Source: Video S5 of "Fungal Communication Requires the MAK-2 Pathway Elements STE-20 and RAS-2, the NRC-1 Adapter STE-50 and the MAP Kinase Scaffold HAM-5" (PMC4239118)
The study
The authors look for proteins that work with the MAK-2 MAP kinase cascade (NRC-1, MEK-2, MAK-2), which governs communication and fusion between genetically identical cells. They use affinity purification with mass spectrometry, interaction tests, mutants and live imaging of tagged proteins.

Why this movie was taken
HAM-5, first found in a screen for mutants that fail to undergo cell fusion, was followed in germinating spores and also in hyphae of an established mycelium; this movie is of the established colony. Green is HAM-5 fused to GFP, described as functional and driven by the ccg-1 promoter; the exact strain background is not stated for this movie. There is one panel and one colour, with no separate membrane or nuclear marker. Imaging is spinning disc confocal with a 63x/1.2 water objective. The printed clock, read as minutes:seconds, runs from 0 to about 31 min over 78 frames, about 24 s per frame on average (methods state 20 s intervals). No scale bar is shown.

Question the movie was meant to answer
Where is HAM-5-GFP in hyphae within an established colony, and does its distribution change over time?

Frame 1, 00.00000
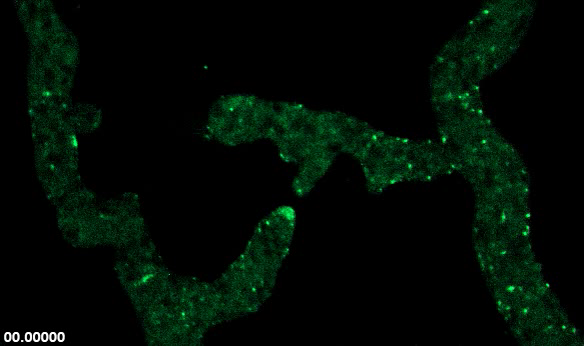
Two hyphal branches of an established Neurospora colony appear poised to fuse. Each arises from a different main hypha, and their tips face each other across a narrow gap. Fusion links genetically identical hyphae into a network that shares cytoplasm, nutrients and organelles. In germlings, other work shows that partners home toward each other by taking turns: MAK-2 and the protein SO alternate at the two tips every few minutes, probably so that a cell does not respond to its own signal. HAM-5 is needed for fusion and is linked to the NRC-1/MEK-2/MAK-2 cascade, probably as a scaffold. The movie tests whether it also gathers at fusion tips in mature hyphae, and whether that gathering changes with time.

At the start the pair is unequal. The lower branch holds a dense cap of HAM-5-GFP at its apex, on the side nearest its partner, whereas the slender upper branch has only a small spot at its tip. Elsewhere HAM-5 is dispersed through the cytoplasm, sparing dark areas that are probably nuclei or vacuoles, and forms puncta, many along the cell edge, of unknown identity. The asymmetry fits one phase of alternating signalling, but a single frame cannot distinguish that from a fixed difference between the tips.

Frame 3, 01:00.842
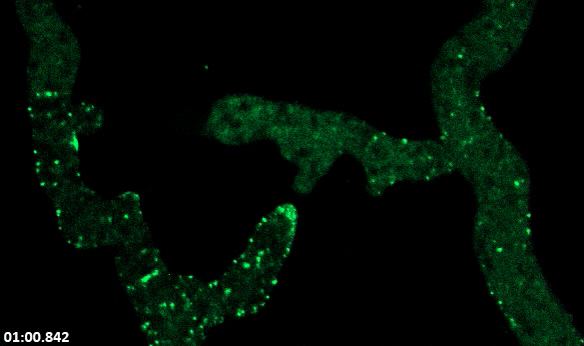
The two partners are moving in opposite directions, which favours alternating signalling over a fixed difference between tips, though one minute is not yet a cycle. In the lower partner, HAM-5 leaves the cytoplasm and assembles into many bright puncta, in the interior and along the cell edge, while its apical cap persists, turns granular and extends down one flank. Dimming between the puncta points to clustering of existing protein; new synthesis would be too slow. Meanwhile the upper branch loses its tip spot within 30 s, then most puncta in its distal part, leaving HAM-5 diffuse there.

The switch is not confined to the tip. In the parent hypha, puncta appear first below the upper bright crossbar and in the fusing branch, then in the stretch between; beyond that crossbar the cytoplasm stays diffuse. The crossbars are probably septa, limiting how far the state spreads. Reversible scaffold assembly under MAK-2 control is one plausible cause.

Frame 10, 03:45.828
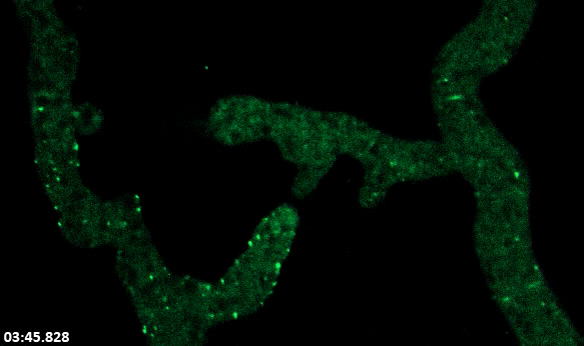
The lower partner is now reversing its assembly, and HAM-5 returns to the cytoplasm. Clustering stays strong until about 2:00. By 2:30 puncta have dwindled in the junction at the branch base, and by 3:00 the fusing branch follows: interior puncta shrink or vanish while the cytoplasm between them brightens, nearly doubling from its low at about 1:00 to 3:45. That reciprocal change points to puncta dissolving; bleaching or degradation would not refill the cytoplasm. The apical cap thins through 3:15 and is gone by 3:45, after most interior puncta but before the edge puncta, which remain scattered along the branch. The probable septa of the parent hypha lose their HAM-5 over the same minutes, so the whole connected region again switches together, but release is slower than assembly was.

The upper tip stays diffuse, so for now neither tip holds HAM-5, and a strict handover has not been shown. However, a bright crossbar, probably a septum, lights up in the upper branch's parent hypha from about 3:15, and a few puncta return near the branch base and in its side bud, perhaps the start of that partner's turn.

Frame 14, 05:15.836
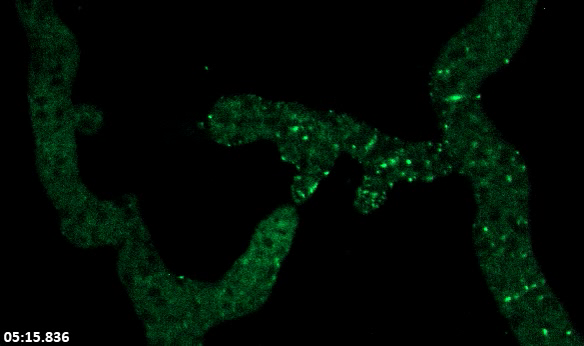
The upper partner now takes its turn, so the two hyphae have swapped states, strong support for alternating signalling. HAM-5 reassembles in the upper branch, but not first at the facing tip: by 4:00 puncta gather near the branch base and in the neighbouring side bud. The fusing tip follows at about 4:30, and by 5:00 HAM-5 lines one flank and dots its apex while the surrounding cytoplasm dims, again pointing to clustering of existing protein. Puncta also spread into the distal branch, and by 5:15 into the parent hypha, where probable septa brighten.

HAM-5 also lights an oblique bar across the upper branch, probably a septum, since septa carry HAM-5 in earlier work (PMC4238974). It places the bud and branch base in one compartment and the fusing tip and distal branch in the next, so the order of loading may reflect one compartment switching before another. The bud's response means facing this partner is not required, though it may be sensing another signal.

The lower partner finishes dissolving its edge puncta, leaving nearly uniform HAM-5 around dark probable nuclei or vacuoles. A short interval with neither tip loaded separates the turns.

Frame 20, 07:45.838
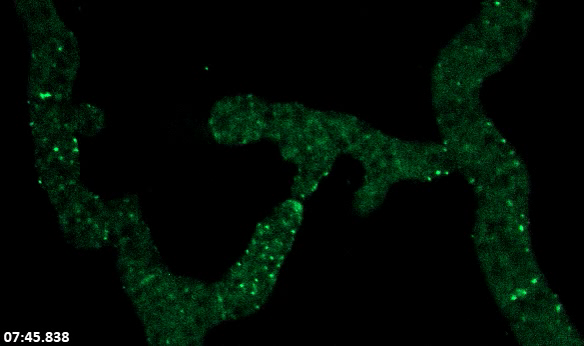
The pair swaps again, completing one full cycle: the lower partner reloads as the upper one releases HAM-5. While the lower partner is diffuse, its apex tapers toward the upper tip and the dark gap between them closes at about 6:00, so the tips touch or nearly touch from here on. The lower partner stays diffuse until about 7:00, then gains a faint apical cap by 7:15, and a strong cap facing its partner plus many branch puncta by 7:45. That resembles its state at the start, giving a period of roughly seven minutes. Its parent hypha also repeats the earlier order, with puncta near the upper probable septum and in the fusing branch before the stretch between.

The upper partner peaks around 5:45 to 6:30, then dissolves its clusters. Its branch and side bud are largely diffuse by 7:45, while the parent hypha, which loaded later, keeps some puncta and a bright lower septum. Here puncta appear on both sides of probable septa, so septa do not strictly confine the state, as I suggested; Neurospora septa have pores. A few flank spots linger at the upper tip, so this handover overlaps. Such opposite states suggest the cytoplasms have not yet joined.

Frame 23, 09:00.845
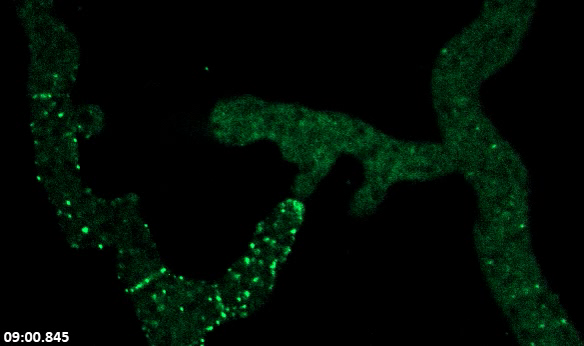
The lower partner drives its second turn to full assembly, which spreads from the fusing branch into the parent hypha. Puncta crowd the branch and reach the probable septum at its base by 8:00, then fill the junction compartment by 8:30. The next septum lights up across its full width and is beaded by 9:00. Puncta enlarge as the cytoplasm between them dims, so clusters probably grow by recruiting or merging existing HAM-5. The apical cap turns granular and runs down one flank, as in the first cycle.

A second group of puncta builds near the upper septum and side bud, while the stretch between stays sparse. One wave from the fusion tip therefore cannot easily explain the pattern; compartments may switch semi-independently. Some puncta now also lie beyond that septum.

The upper partner completes release: its flank spots vanish by 8:30, and its parent hypha follows, with few puncta left by 9:00. The closely apposed tips still hold opposite states, so their cytoplasms probably remain separate.

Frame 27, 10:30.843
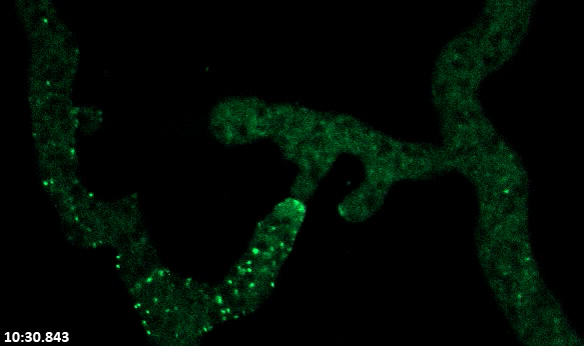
The lower partner is ending its second turn, and this time release clearly starts near the fusion tip. Cytoplasm just behind the apex brightens from 9:45 as the granular cap smooths and nearby puncta disappear; by 10:30 that zone is diffuse beneath a thinner cap, while clusters persist toward the branch base. Local refilling again points to puncta dissolving, and the gradient suggests the releasing signal, perhaps a phosphatase or negative feedback on MAK-2, acts first at the tip. The cap probably outlasts its neighbours because it is anchored separately at the membrane. In the parent hypha the upper probable septum fades by 10:30, whereas the lower one, nearer the branch, dims but stays beaded across its width. Some puncta appear beyond the upper septum before thinning out, so the far region lags.

In the upper partner, the fusing tip stays diffuse, but the side bud gains a HAM-5 crescent at 10:30, on the flank nearest the lower tip. As in its first turn, the bud leads; it may be sensing the same partner, though this onset rests on one frame.

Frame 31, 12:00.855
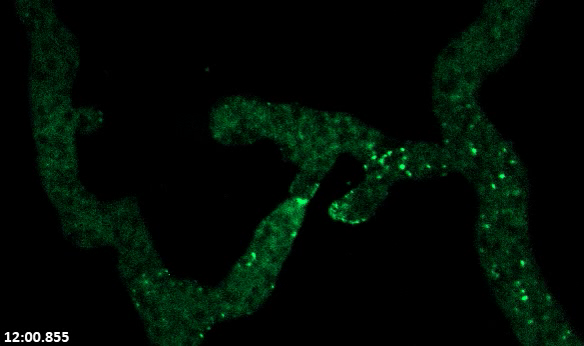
The upper partner begins its second turn about seven minutes after its first, so the rhythm repeats. The side bud leads again: its crescent, now confirmed, becomes a granular lining around the bud tip as HAM-5 clears from the cytoplasm. Puncta appear at the bud's base by 11:15 and enlarge by 12:00, while the fusing branch, beyond the oblique septum, loads one flank only at the end. The parent hypha, which shares the bud's compartment, already has several puncta at 11:00; together these favour a compartment switching broadly, with the bud ahead, over a wave spreading outward from the branch.

The lower partner finishes its release from tip to base, and its probable septum near the branch, still beaded at 11:15, fades by 12:00.

At the contact, the lower partner's broad cap gives way to a compact HAM-5 focus by 11:45, as its rounded apex tapers toward the partner. The focus could belong to either tip, and may mark adhesion or local wall remodelling. Cytoplasmic brightness still differs sharply across the contact, so mixing is not evident.

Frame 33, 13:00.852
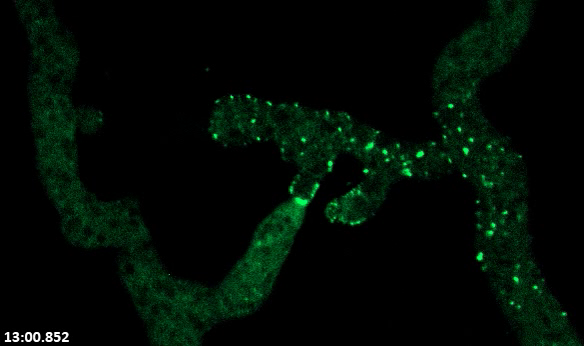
The upper partner brings its second turn to near-full assembly, and the two hyphae are again in opposite states. Its distal branch, still diffuse at 12:00, gains many edge puncta by 12:30, and by 13:00 they ring the blunt end while the cytoplasm dims. This branch and the fusing tip again follow the bud and branch base, from which the oblique septum divides them. Near the base and in the parent hypha, some puncta become larger and brighter, probably by recruiting or merging existing HAM-5. The parent's puncta now reach the probable septum above the branch junction, and the hypha beyond it stays diffuse, so the switch stops close to a compartment boundary this time.

The fusing tip now carries HAM-5 on both flanks, and the contact focus widens into a short band. Meanwhile the lower partner loses its last obvious puncta and becomes almost uniformly diffuse. The band's growth during the upper partner's turn suggests that this tip supplies at least part of it, though a persistent adhesion zone shared by both remains possible. The sharp cytoplasmic difference across the contact still argues against fusion.

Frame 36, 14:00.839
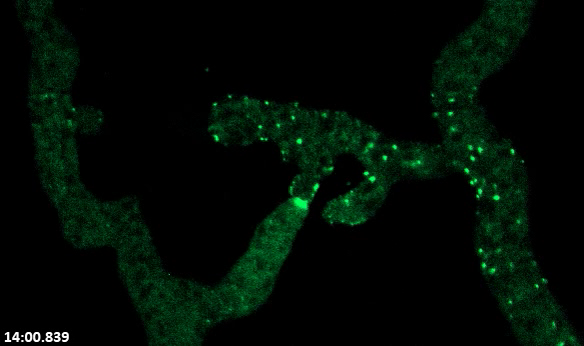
The upper partner has passed its peak and begins to release HAM-5, starting in the side bud and branch neck. The bud, which led assembly, also releases early: by 13:45 its granular lining has thinned and its cytoplasm has brightened. The neck refills too as its large puncta shrink or disappear, leaving a hazy patch by 14:00 that may be a cluster dissolving. The distal branch keeps many edge puncta and the parent hypha stays loaded, so release is again staggered, with the parent lagging.

The lower partner appears to be starting a third turn, about seven minutes after its second. HAM-5 at the contact thickens from a band into a broad patch extending onto the lower apex, and puncta appear near its parent's side bud and upper probable septum at 14:00, the region that loaded early before. This makes a contribution from the lower tip more likely than I suggested. The upper tip still holds flank HAM-5, so the turns overlap, yet its cytoplasm remains much dimmer than its partner's, giving no sign of mixing.

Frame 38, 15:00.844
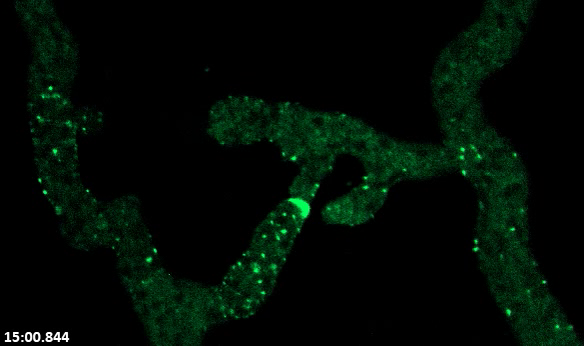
The lower partner enters its third turn in full, about seven minutes after reaching a similar state at 7:45, so the rhythm continues despite tip contact. Its parent hypha leads: by 14:30 the upper probable septum and nearby puncta are bright while the fusing branch is only faintly granular. Within the next 30 s the branch fills with puncta and its cytoplasm dims, again pointing to rapid clustering of existing HAM-5. The junction between these regions stays mostly diffuse, supporting semi-independent switching.

At the contact, the patch grows into a thick crescent following the lower apex while the upper tip loses most of its flank HAM-5. This places most of the crescent in the lower tip, so my suggestion that the upper tip supplied the earlier band is weakened.

The upper partner's release is nearly complete: its distal branch and neck become diffuse, while its parent keeps a few puncta. The difference in cytoplasmic brightness across the contact shrinks within this minute, from about twofold to near equality. The lower tip's clustering accounts for this, so it is no sign of mixing.

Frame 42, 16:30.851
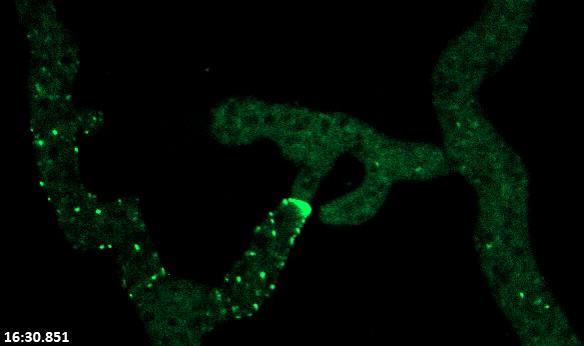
The lower partner holds its third turn at full assembly, and its HAM-5 coarsens into fewer, larger clusters. From 15:15 to 16:00 a few branch puncta become conspicuously large, while small interior ones near the apex disappear. By 16:30 a nearly empty zone lies behind the crescent, flanked by edge puncta. In the previous turn the cytoplasm there brightened as puncta dissolved. Here it stays dim, so this HAM-5 has probably merged into larger clusters or moved to the cell edge and crescent, rather than been released.

The parent hypha catches up: the stretch between its upper septum and the branch junction gains edge puncta by 15:45, and some lie beyond that septum by 16:30. The junction compartment, which filled last turn, remains mostly diffuse, so the reach of the switch varies between cycles.

The upper partner completes release. Its flank spots are gone by 15:45 while the crescent persists, which further assigns the crescent to the lower tip. The lower cytoplasm has fallen to about the brightness of the slender tip and well below the rest of the upper branch; with HAM-5 so fully clustered on one side and diffuse on the other, the two still hold opposite states and show no sign of fusion.

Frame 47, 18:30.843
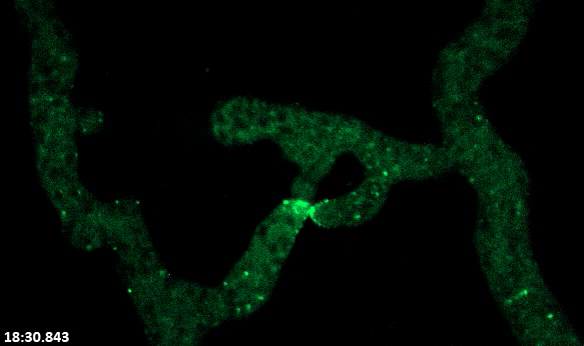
The side bud of the upper partner now proves to be a second fusion partner. It grows across the remaining gap, tapers toward the lower tip, and touches its flank by about 17:45. The lower tip's crescent is thickest on this side, suggesting that both respond to each other; this supports my guess that the bud was sensing the lower tip.

HAM-5 is then handed over at the new contact. The lower branch's puncta shrink from 17:15 as its cytoplasm refills, and its cap turns hazy, while the parent hypha releases too. By 18:00 HAM-5 spots the bud tip, and by 18:30 it lines the tip, with puncta toward the bud's base and a septum brightening in its parent hypha. This onset comes about seven and a half minutes after the bud's previous one, so the rhythm holds.

The slender tip and distal branch remain largely diffuse, so the bud again leads. At the older contact the refilled lower tip is once more clearly brighter than the slender tip, so even with both sides diffuse the cytoplasms do not appear to have mixed.

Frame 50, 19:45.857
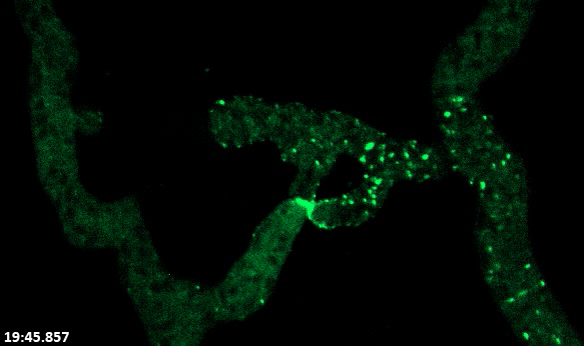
The upper partner carries its third turn to near-full assembly, about seven minutes after its second. The bud still leads: by 19:00 puncta fill its base and the branch neck, and by 19:45 several are larger and the cytoplasm between them is dim, again consistent with existing HAM-5 clustering. The parent hypha begins loading by 19:00, near the branch junction and around its lower septum, whereas the distal branch and slender tip gain edge puncta only by 19:45. The bud, neck and parent share one compartment, while the oblique septum cuts off the two late regions, so for the third time this compartment switches before the one beyond. In earlier work HAM-5 puncta likewise oscillated across several compartments around a fusion point (PMC4238974).

The lower partner finishes releasing. By 19:00 its hazy cap has become a sharp band spanning both contacts, while the cytoplasm behind it brightens most near the tip, suggesting HAM-5 is released there and spreads toward the base. The retained band probably marks protein anchored at the adhesion zone, perhaps contributed by both sides.

The bright lower tip now abuts a dim bud and a dimming slender tip, so neither contact shows evidence of cytoplasmic mixing.

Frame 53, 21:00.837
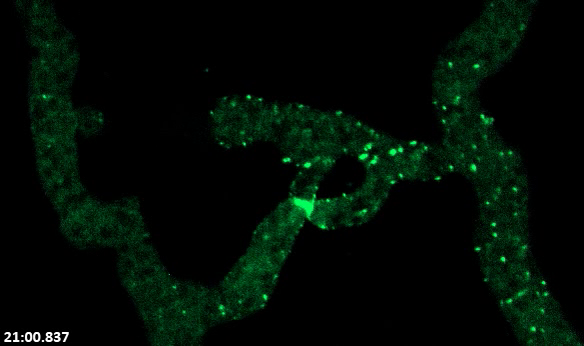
The upper partner passes its peak and begins to release HAM-5 as the lower partner starts its fourth turn, about six minutes after its branch began the third, slightly early. Puncta are dense in the bud base and neck at 20:00, then become fewer; by 21:00 the cytoplasm of both has brightened, with a hazy patch in the neck like that seen at 14:00, probably a dissolving cluster. The distal branch stays loaded, and the parent hypha is still full of puncta; a few now lie beyond its upper septum, in the compartment that stayed diffuse last turn. Release again starts before loading has finished elsewhere.

In the lower partner, edge puncta and a faint probable septum appear at the branch base by 20:30, and the branch cytoplasm dims slightly as puncta spread. Here the branch leads its parent, the reverse of the third turn, so no fixed region starts the switch.

HAM-5 at the contacts thickens into a wedge, probably fed by the lower tip. The bud and lower tip now look similarly bright, but release on schedule explains this without fusion.

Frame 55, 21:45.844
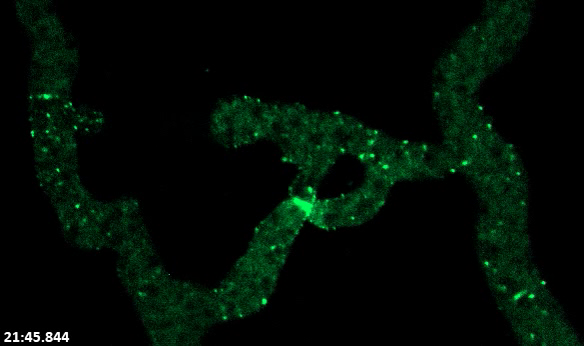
The lower partner extends its fourth turn into its parent hypha while the upper partner releases HAM-5. Around the parent's side bud, puncta appear within about 30 s. The upper probable septum lights up across its width by 21:45, roughly seven minutes after it did so in the third turn, so the parent keeps its rhythm even though the branch started first this time. The fusing branch gains few new puncta and its cytoplasm stays fairly bright, leaving its assembly weaker than at the same stage last turn.

In the upper partner, the large neck puncta dwindle after 21:15 and the distal branch loses many edge puncta. The hypha beyond the parent's upper septum clears soon after loading, so it barely lags now; the parent's lower probable septum stays bright, again outlasting nearby puncta.

The contact wedge narrows into a band, and a bright punctum appears in the slender tip beside it. Haze in the adjoining bud could be HAM-5 released locally or crossing from the lower tip. Because the bud and lower tip are similarly bright, that contact can be neither shown fused nor excluded; the slender tip is still much dimmer than the lower tip, as it was before.

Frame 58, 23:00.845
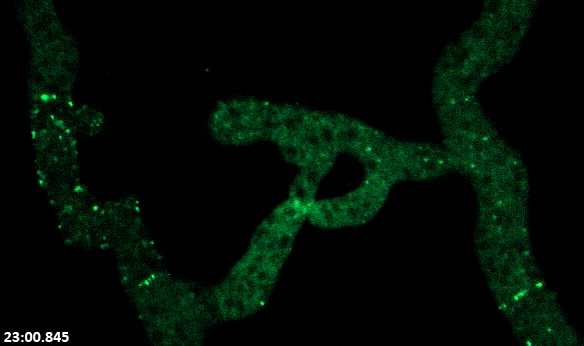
The slender tip and lower tip may have fused, with a pore opening at their contact between 22:00 and 22:30. In those 30 s the dense HAM-5 band, which had persisted through the lower tip's last release, breaks into a few hazy spots; by 23:00 only faint patches remain, and no boundary is visible between the slender tip and the lower tip. In fusing germlings HAM-5 likewise stays at the contact until the two cytoplasms mix (PMC4238974). The slender tip brightens over the same minute, though only to about three quarters of the lower tip's level, the usual ratio when both are diffuse. HAM-5 haze covers the bud's contact, so fusion there cannot be judged. The lower branch also loses its puncta about two minutes after loading, cutting its fourth turn short, so both sides are now diffuse together. Mixing could impose one signalling state on both and dissolve the adhesion scaffold, but an early, unusually complete release remains possible without a cytoplasmic or membrane marker.

The lower parent hypha does not follow its branch. Its edge puncta multiply, its cytoplasm dims, and the probable septum above the diffuse junction compartment becomes beaded, again showing semi-independent compartments. In the upper partner, the last neck puncta dwindle while its parent's lower probable septum stays bright.

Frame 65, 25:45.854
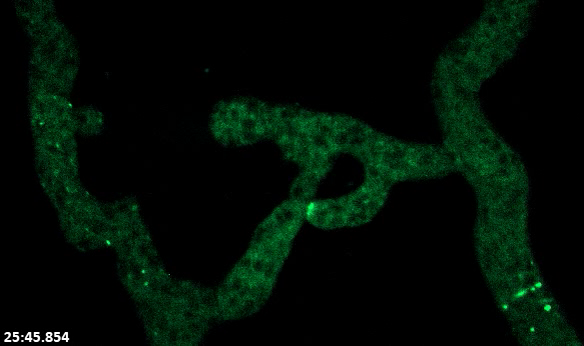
The two branches stay diffuse together for nearly three minutes, which fits a shared cytoplasm but does not prove it. HAM-5 puncta in the upper neck and parent hypha are gone by about 24:00 and none return, although the upper partner's fourth turn is only just due.

The evidence at the contacts is mixed. The slender tip and lower tip look continuous until about 25:00, but at 25:15 to 25:45 a faint dim line curves between them, so a wall with a narrow pore, or no pore, remains possible. The bud is clearly separate: by 24:00 its rounded apex is divided from the lower tip by a dim line. HAM-5 first forms a haze at that apex, then a compact cap by 24:30 that brightens to 25:45. With almost no puncta behind it, this is local recruitment, perhaps renewed signalling at an unfused contact, or a deposit at a wall or plugged pore.

The lower parent hypha, loaded until about 23:45, releases its HAM-5 on its own schedule: puncta dwindle, septa fade and cytoplasm brightens. The upper parent's lower probable septum stays bright, with new clusters beyond it from 25:00, so that neighbouring compartment behaves independently.

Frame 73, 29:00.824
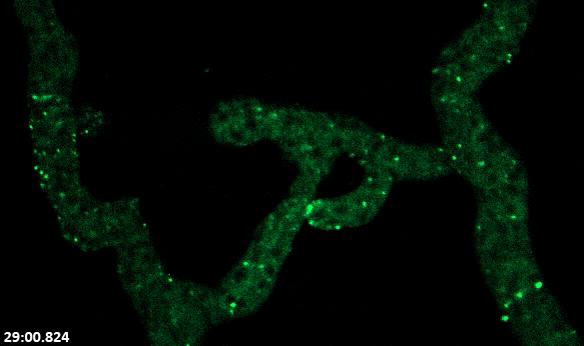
The two branches now assemble HAM-5 in overlapping turns instead of alternating, which strengthens the case for fusion, since fused Neurospora hyphae in earlier work load and lose their HAM-5 puncta together (PMC4238974). The upper partner begins its delayed fourth turn: puncta line the bud's edge by 27:00 and reach the neck and parent hypha by 27:15, roughly one to two minutes late. The lower branch gains small edge puncta from 27:45, and both carry puncta at 29:00. Mixing may have reset their timing, though the lower branch is itself due after about seven minutes, so delay of the upper partner alone could produce the overlap. Assembly is sparse, and the cytoplasm dims little. By 29:00 puncta also spread beyond the upper parent's upper septum, a compartment that has rarely loaded since the first turn.

No dense HAM-5 returns where the slender tip meets the lower tip, as expected if that adhesion scaffold is no longer needed. The bud's cap persists and spreads around its apex, becoming granular, so it now looks like a fusion tip still signalling at an unfused contact, making a wall deposit or plug less likely.

The lower parent loads its upper probable septum and nearby puncta by 28:30, keeping its seven-minute rhythm.

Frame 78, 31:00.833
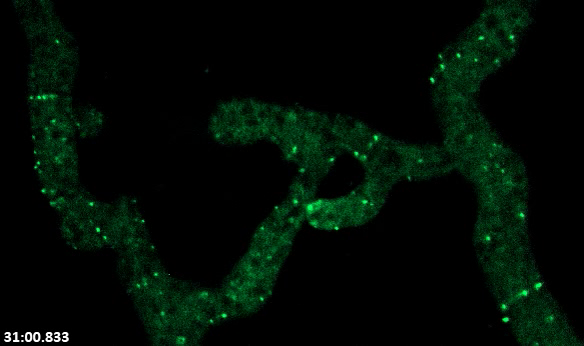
The two branches stay in a weak, shared assembly state to the end of the movie. Sparse puncta persist in the upper neck and bud base. The lower branch nearly loses its puncta at 29:45 apart from a cluster at its base, then regains a few along its edge by 30:30, while others appear in the slender tip and around the junction by 31:00. Neither side clusters fully or turns opposite to the other, which fits coupled cytoplasm with a damped rhythm. However, the join looks constricted and at 29:45 again shows a faint dividing line, so fusion remains unproven.

The bud keeps its cap beside the lower tip, and by 31:00 the cap is hazier while the bud's cytoplasm is brighter than that across the contact. This suggests local HAM-5 release and a contact that is still unfused.

The lower parent hypha continues its own turn. Puncta extend from the upper septum region past the bend by 30:00 and into the junction compartment by 30:30, which the last two turns barely reached. In the upper parent, the far compartment beyond its upper septum carries more puncta than at any earlier time. The lower septum, which cleared after the first turn, has stayed loaded since about 18:30 and so has dropped out of the rhythm.

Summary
Facing Neurospora hyphae took turns assembling HAM-5, a probable scaffold for the MAK-2 cascade, as they grew together. In each turn, a partner gathered HAM-5 into puncta and tip or contact deposits while its cytoplasm dimmed, then dissolved most puncta as the cytoplasm brightened. This reciprocal change suggests reversible clustering rather than synthesis or degradation.

The lower partner was most loaded at about 1:00, 9:00, 15:45 and, weakly, 21:00 to 21:45; the upper at about 6:00, 13:00 and 20:00. Each cycle took roughly seven minutes, with the partners in nearly opposite phase, though handovers sometimes overlapped. The tips touched or nearly touched from about 6:00 and shared a HAM-5 focus by 11:45, and alternation continued. A side bud reached the lower tip by 17:45 and cycled with the upper partner, ahead of the slender tip, from which a probable septum divides it.

Between 22:00 and 22:30 the contact band broke up, and the slender and lower tips may have fused. Both branches then stayed diffuse, before weak, overlapping assembly from about 27:00. The bud kept a HAM-5 cap and probably remained unfused.

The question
The movie answers clearly that HAM-5-GFP is dynamic. It moves between diffuse cytoplasm, puncta in the interior and along the cell edge, fusion tips and contacts, and probable septa. Alternation is best shown by the lower partner loaded at 9:00 and 15:45 with the upper largely diffuse, and the reverse at 13:00 and 19:45; 21:00 catches a handover, with a dense contact wedge.

The answer is partial on what the sites are and what the changes do. HAM-5 at septa and its absence from nuclei are known from other work (PMC4238974), but without membrane, nuclear or MAK-2 markers here the puncta are unidentified, fusion is unproven and kinase control is inferred. This is one encounter, with ccg-1-driven expression that may affect clustering.

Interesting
1. HAM-5 switches far behind the tips, and timing often changes at probable septa (9:00, 13:00, 21:45). In all three turns before 22:00 the upper partner's bud and neck loaded before the slender tip beyond the oblique septum, while the junction behind the lower branch joined only some turns. Hyphal regions may contain semi-independent oscillators linked through septal pores; earlier work also found oscillation spanning several compartments around a fusion point (PMC4238974). I am confident of the pattern, less so of the cause. Imaging HAM-5 with MAK-2 and a septal marker, then inhibiting an analogue-sensitive MAK-2, would test this.

2. The bud led its partner's second and third turns and homed to a tip already engaged with another branch. One tip may signal to two partners, and being occupied may not stop attraction. Contact is clear; attraction is moderately likely. Ablating the slender tip or bud, and surveying more encounters, would test it.

3. Scaffold loss at the contact was followed by a damped, delayed rhythm in the two branches. In earlier work HAM-5 stayed at germling contacts until cytoplasms mixed, and fused hyphae then oscillated together (PMC4238974), so cytoplasmic mixing may have reset the oscillator here. Against this, a dim line reappears at the join at 25:15 and 29:45, and a missed turn could look similar. I am moderately sure at best. Putting a photoconvertible cytoplasmic protein in one partner, with a membrane marker, would time pore opening; fusion-pore mutants should keep alternating if mixing is the cause.

